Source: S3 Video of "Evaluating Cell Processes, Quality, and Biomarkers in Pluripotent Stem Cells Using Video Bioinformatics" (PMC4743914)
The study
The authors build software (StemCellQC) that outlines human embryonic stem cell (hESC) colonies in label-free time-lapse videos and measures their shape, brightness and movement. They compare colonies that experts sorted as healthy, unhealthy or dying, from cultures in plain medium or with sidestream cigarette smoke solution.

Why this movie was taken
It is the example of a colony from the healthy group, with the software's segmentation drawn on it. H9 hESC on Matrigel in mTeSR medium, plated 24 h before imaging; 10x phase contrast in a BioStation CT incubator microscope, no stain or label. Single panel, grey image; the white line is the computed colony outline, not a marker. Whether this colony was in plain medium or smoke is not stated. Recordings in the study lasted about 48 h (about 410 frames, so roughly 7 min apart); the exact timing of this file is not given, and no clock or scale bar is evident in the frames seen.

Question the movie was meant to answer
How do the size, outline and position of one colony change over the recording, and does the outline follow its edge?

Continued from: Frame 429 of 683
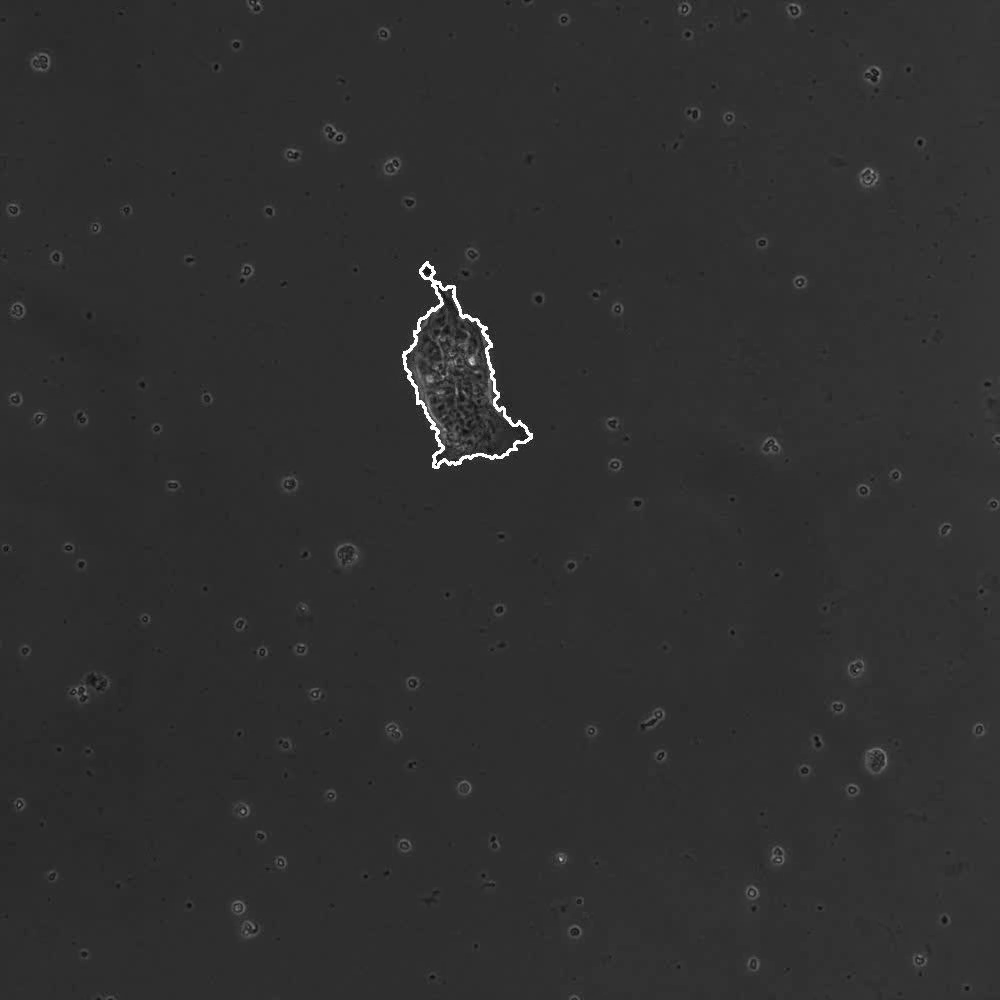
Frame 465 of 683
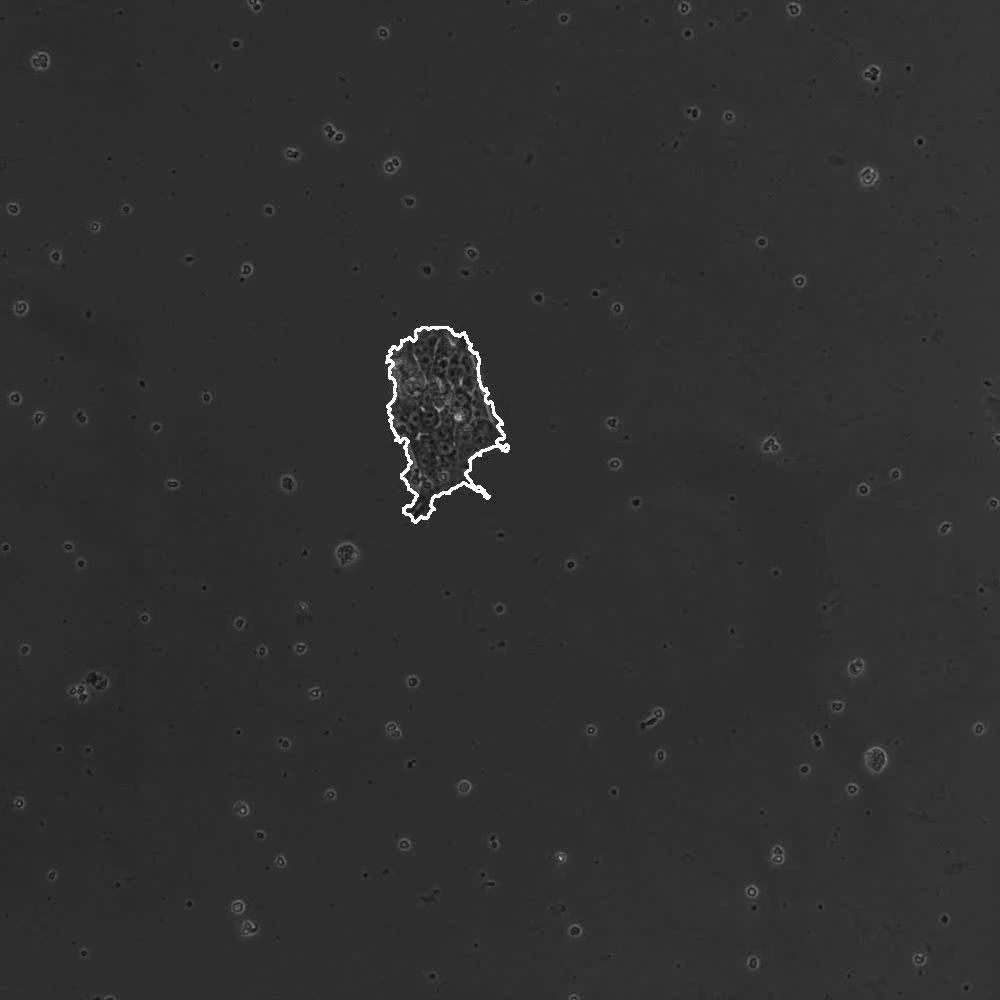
The colony abandons its upward axis, passes through another multi-cornered tug-of-war and slides back toward its lower end. The upper spike and a lower corner first shorten, leaving a smooth oval. Corners then grow on both flanks and below, pulling the sheet into a broad diamond. The flank corners blunt, the upper tip splays into two points around a concave edge, and both points retract into a rounded rim while the lower foot holds. Probably the upper integrin adhesions fail under myosin tension, so cohesive cells are drawn toward the lower anchors; the re-polarisation noted before was temporary.

The footprint ends perhaps 15–20% larger, and individual cells become easier to distinguish, consistent with reversible flattening. A refractile cell or body appears to persist and travel with the sheet, making ordinary mitotic rounding less likely than a dying cell or retained debris.

The body once looped beyond the spike stays behind, confirming that it was not colony. A thin lower projection, perhaps a retraction fibre, now adds perimeter but little area.

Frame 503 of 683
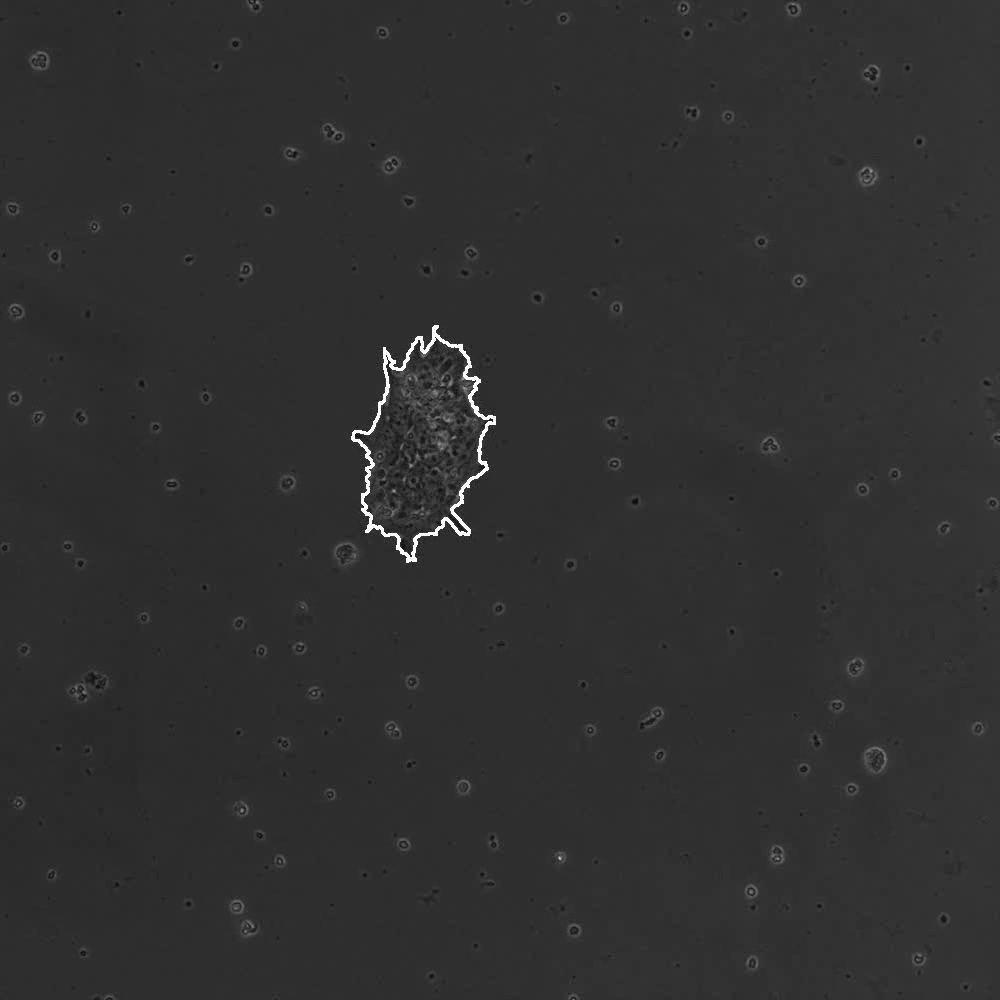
The colony keeps sliding toward its lower end, but it no longer relies on a few dominant anchors. The upper rim first regrows two spikes around a concave edge, so the earlier upper release was not final. Cells beneath the spikes look drawn out toward them, as expected if junctions carry the pull into the sheet. These tips then blunt, corners form briefly on the left flank, and the upper end narrows while the lower end broadens. Probably myosin tension peels the upper integrin adhesions as new ones form below.

By the end, short projections surround an oval sheet, suggesting adhesion shared among many weak sites. The footprint is roughly a quarter larger, nearly all of it gained late in the interval while the interior dims. So quick a gain is probably spreading; no division is resolved. The refractile body travels with the sheet through most of the interval, then dims, so dying-cell clearance, shedding or defocus are all possible.

The lower rim nears a stationary round cluster without clear contact. Thin spikes inflate perimeter more than area.

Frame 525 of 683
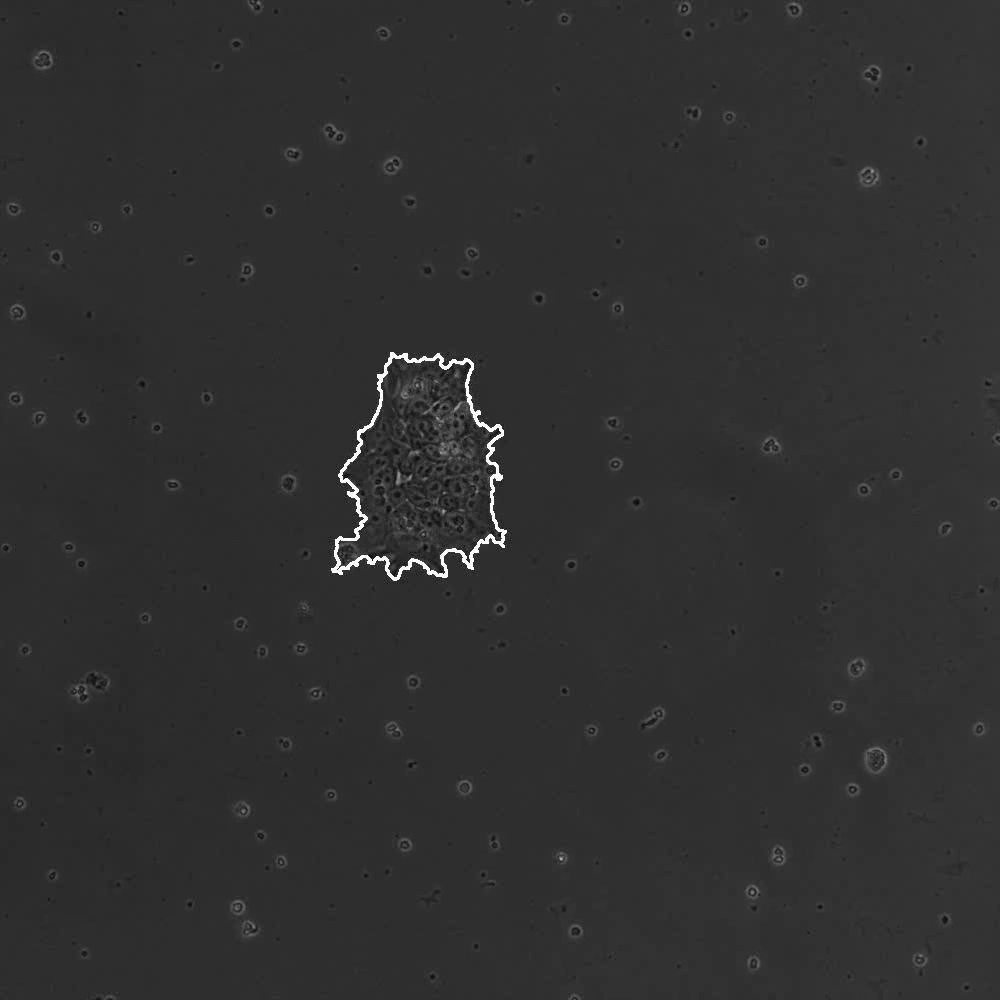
The colony re-polarises from the evenly anchored oval into a sheet with a broad lower front and a narrow rear, and spreads faster than at any earlier time. A left-flank corner forms and persists, the lower right side then reaches outward, and the lower edge widens and advances while the upper spikes come and go and that rim draws back. The front ends as a row of short projections with concave arcs between them, probably actin protrusions held at many small integrin adhesions, while myosin narrows the weaker rear.

The footprint gains about a third even without the round cluster that the outline takes in. Cells in the lower sheet look larger and more distinct and the interior dims, so rapid flattening explains most of the gain; division alone could hardly enlarge a sheet this quickly, and none is resolved. A bright slit between interior cells persists and becomes angular, possibly a border strained by spreading. The granular refractile patch still rides in the upper sheet, arguing against its full clearance.

The lower left edge touches the cluster briefly, draws back, and reaches it again at the end. The outline joins them without evidence of fusion.

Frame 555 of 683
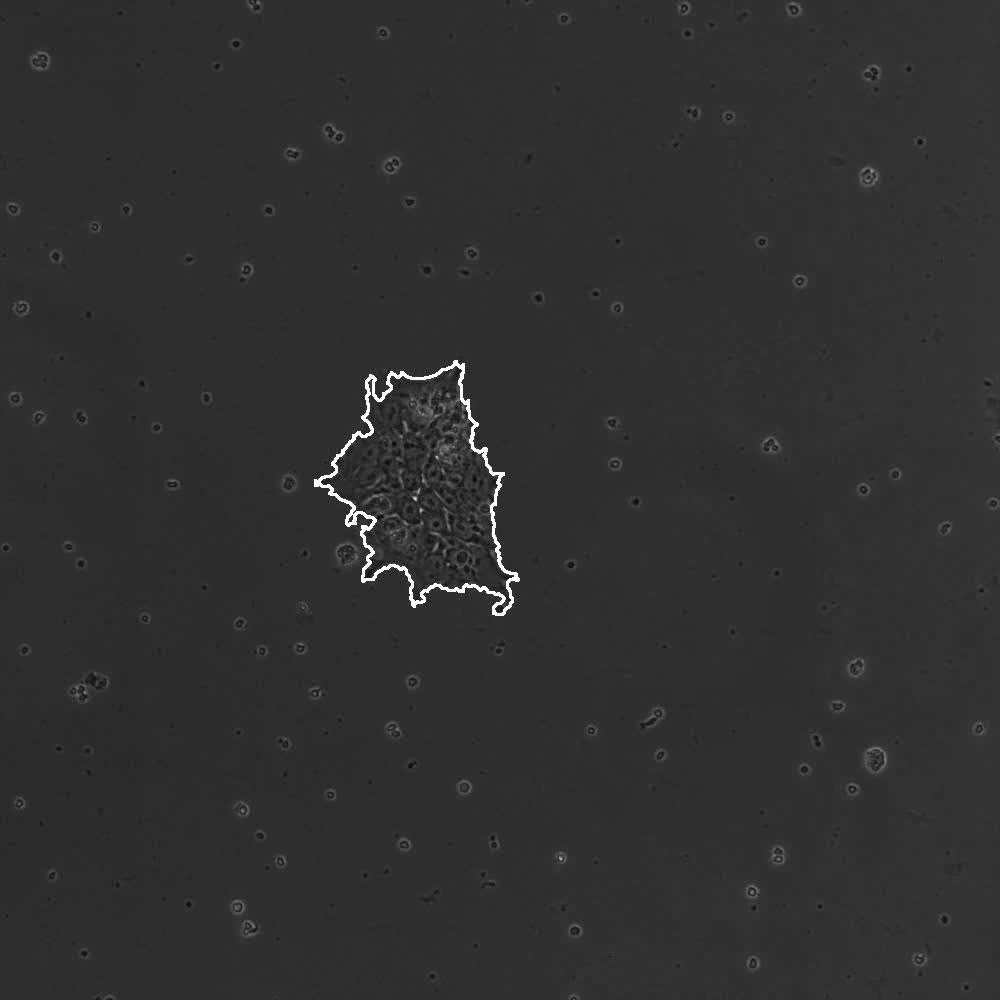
The colony carries on toward its lower end, but it concentrates its pull on fewer, larger corners. The many small front projections give way first to a brief lower-left point, then to a more lasting lower-right corner, and the lower edge advances modestly. The left-flank corner also holds: a thin process reaches outward and the sheet then fills in behind it. Meanwhile the upper rim bows inward between two corners before it slips down and one of them frays, probably as rear integrin adhesions fail under myosin tension.

Inside, cell borders become more conspicuous. The persistent bright slit lengthens, then takes a branched shape where several cells meet, and largely shrinks by the end, more consistent with transient junctional strain than a lasting tear. The granular patch stays in the upper sheet.

The footprint grows by perhaps a tenth, plausibly by spreading; no division is resolved. The round cluster never moves or flattens and finally lies outside the outline, so its inclusion was intermittent mis-segmentation or brief contact, not fusion.

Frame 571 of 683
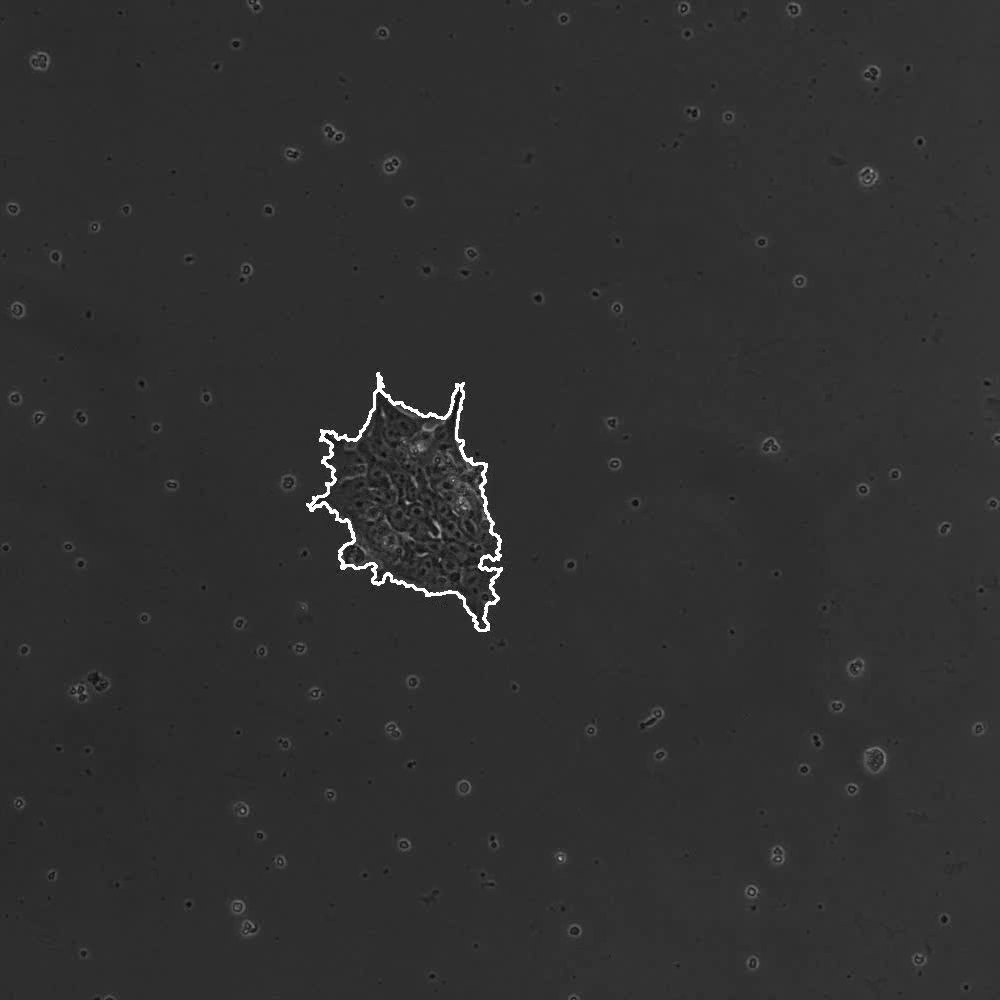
The colony keeps sliding toward its lower end, now mainly by its rear cells catching up while the front holds. The upper-right corner first re-extends as a spike and blunts; the upper rim then sinks between two corners late in the interval, leaving two thin spikes around a deep concave edge. Probably a few rear integrin adhesions persist as tethers while myosin tension draws the cells between them forward. The two granular refractile patches, probably retained debris or dying cells, move down with this upper sheet, so cells are displaced rather than only the rim reshaped.

Along the left flank, the sheet fills in behind its corner, then breaks into several short projections. The lower-right foot first points sideways, then spreads over a small stationary round body and finally sends a longer spike past it; the body has by then shifted inward with the sheet, so the foot has probably picked it up. The footprint hardly changes, arguing for redistribution over growth; no division is resolved. Bright slits still open between interior cells, so junctional strain continues.

The lower-left edge again meets the round cluster, which stays put and rounded, so its inclusion still does not show fusion.

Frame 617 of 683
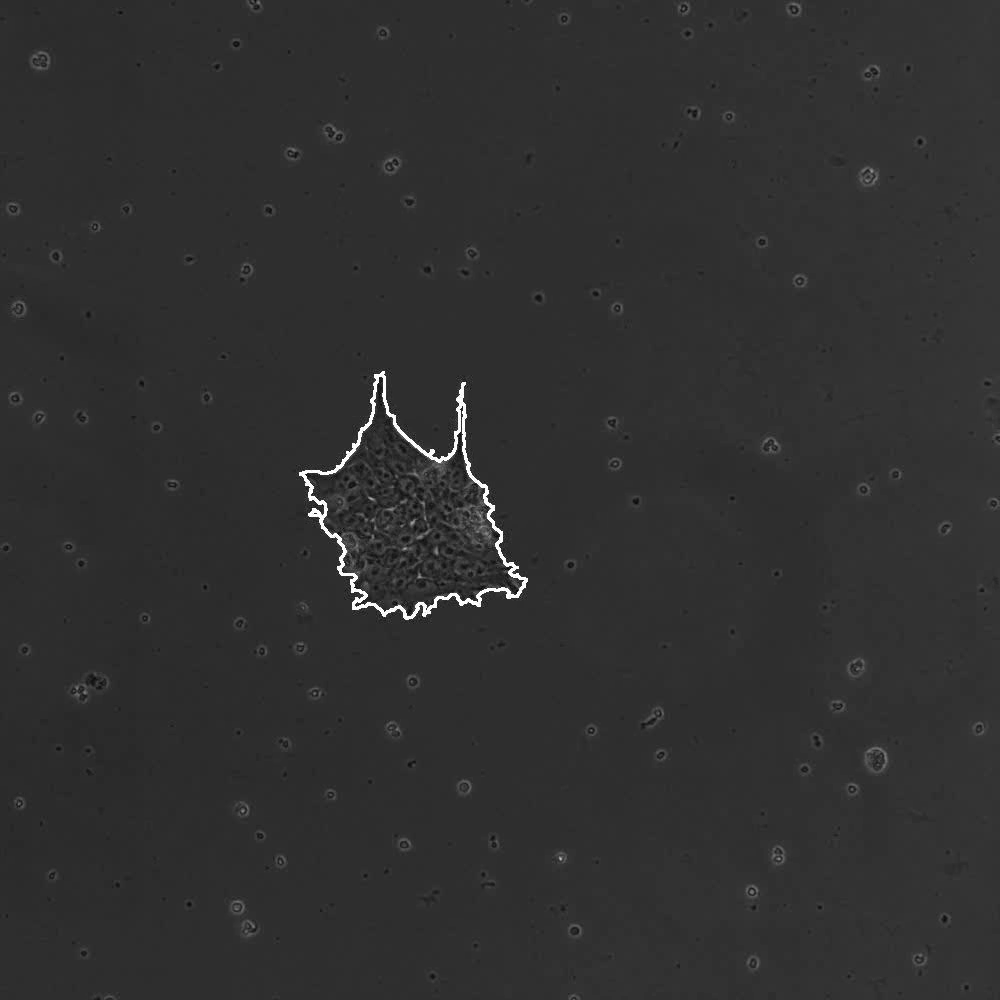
The colony continues toward its lower end by drawing its rear in between two fixed tethers. The two upper tips end almost where they began, while the rim between them sinks into a deep arc and the granular patches move down with the cells. Probably old integrin adhesions hold the tips as myosin tension pulls the sheet forward, thinning the corners into tails; the right tail's outline fluctuates, so its length is uncertain.

The single lower-right foot is absorbed as the lower edge fills in, leaving a broad front with many short projections and a new corner on the right.

About midway the left corner reaches the round body that the colony had shed much earlier and that had stayed fixed since. The body leaves its place and then rides on the sheet, carried inward and still visible as a ringed, refractile spot at the end, so it was hauled in but not evidently destroyed. The sheet also overruns the lower-left cluster: its bright halo goes and its round profiles come to lie inside the sheet's edge, though fusion is unproven. The footprint grows little and no division is resolved. The spikes add mainly perimeter.

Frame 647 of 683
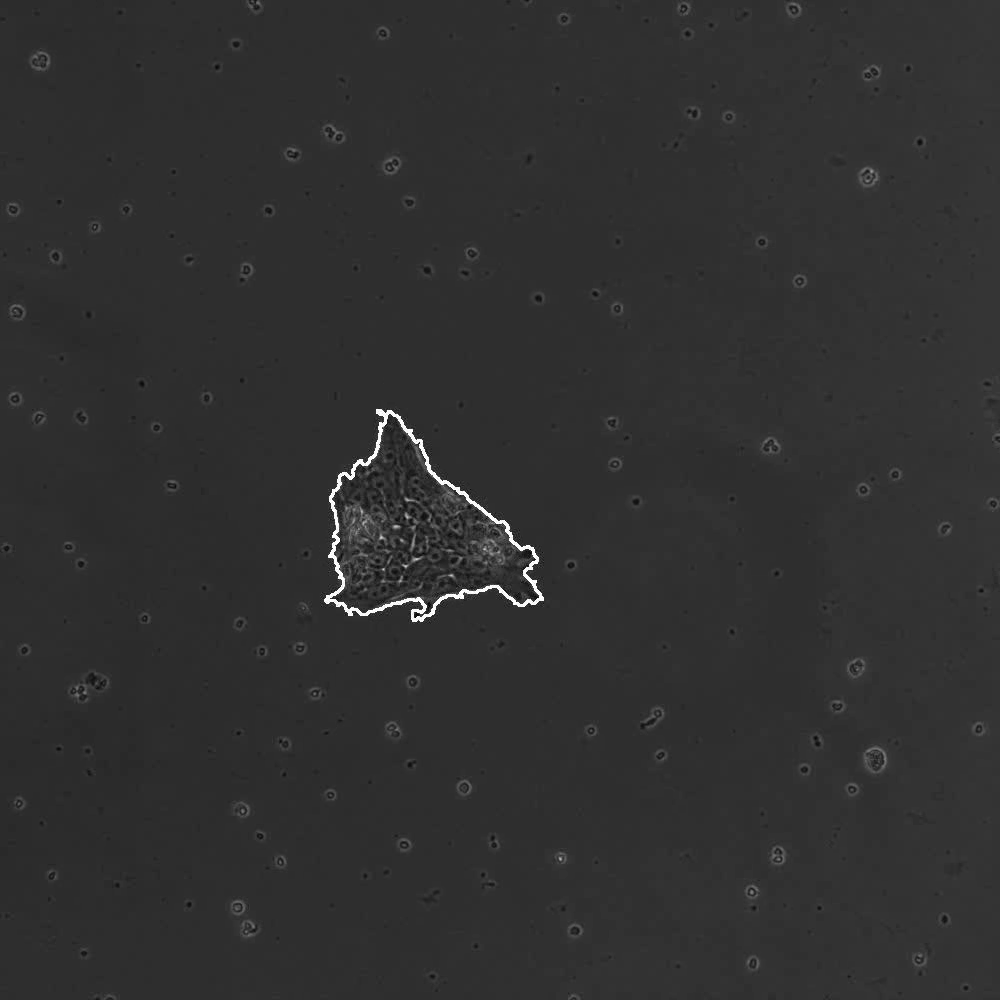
The colony lets go of its rear tethers and rebuilds its pull between two lower corners. The right tail, intact early, is lost abruptly, and the rim behind it straightens into a long oblique edge. The left-flank corner then blunts and draws inward, and the last upper tip narrows and finally shortens. Probably the old integrin adhesions fail one by one under myosin tension, so the tails were only temporary tethers.

The lower front hardly advances. Instead the lower-right foot blunts, re-extends and ends forked, dark and thin, while side projections become a lower-left corner. The right granular patches move down and outward with the cells, so the sheet's interior shifts with its rim.

The footprint falls perhaps a tenth, more likely contraction than cell loss; no division is resolved. A granular patch brightens along the retracted left flank, perhaps thickened cells or the overrun bodies gathering there. Bright slits between central cells become more conspicuous, consistent with junctional strain between opposing anchors.

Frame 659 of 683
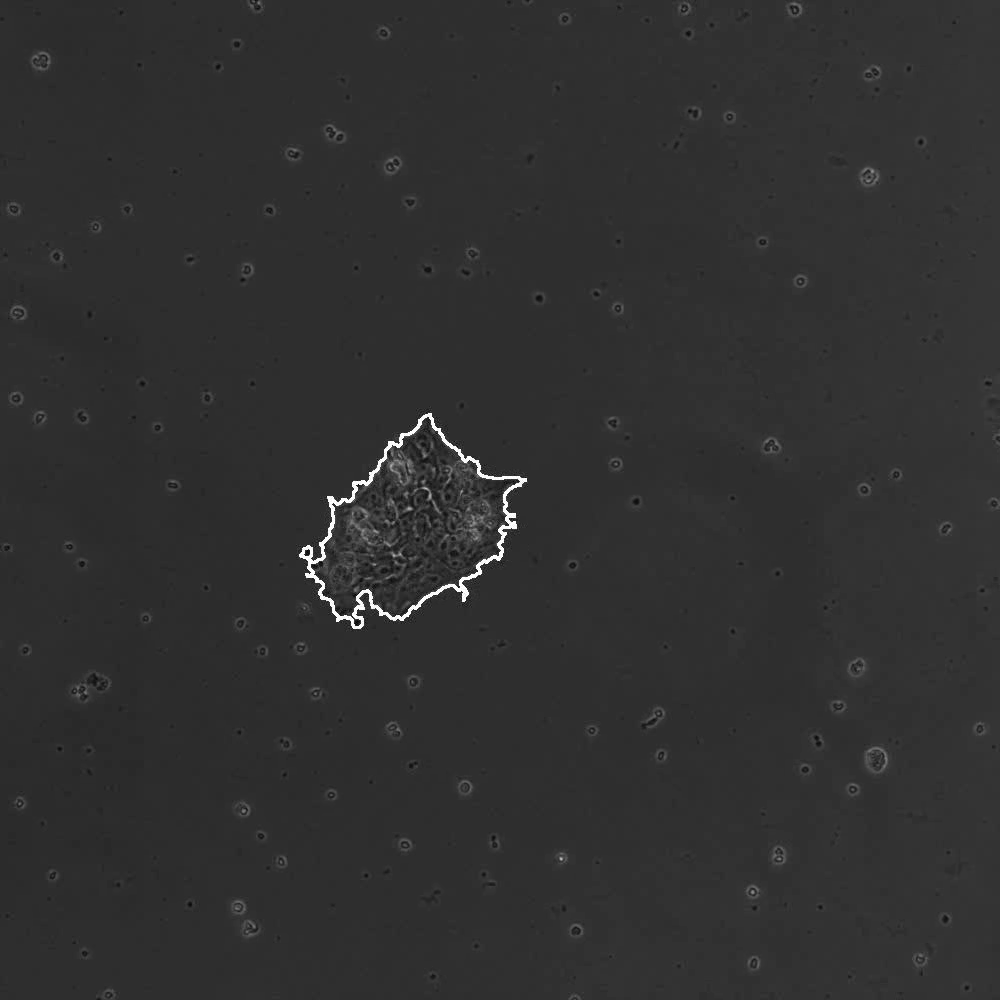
The colony lets go of the two corners that had shaped it and spreads its grip around the rim, then begins to lengthen along a new oblique axis. The upper tip shortens early. The lower-right foot narrows, blunts and briefly re-extends before it is absorbed, leaving a rounded flank. Probably their integrin adhesions fail under myosin tension while new protrusions attach elsewhere: the lower-left edge fills outward, and a spike sharpens late on the upper right.

Despite these losses, the footprint is similar or slightly larger and the sheet barely travels, so cells are redistributed; no division is resolved. A ring-like granular patch appears behind the shortened upper tip and persists beside the older ones, suggesting locally piled or thickened cells, though dying cells or debris remain possible. Bright slits persist after the foot is lost, so strain between opposing anchors, my earlier reading, cannot be their only cause.

The left loop encloses a dark stationary body, adding perimeter rather than colony.

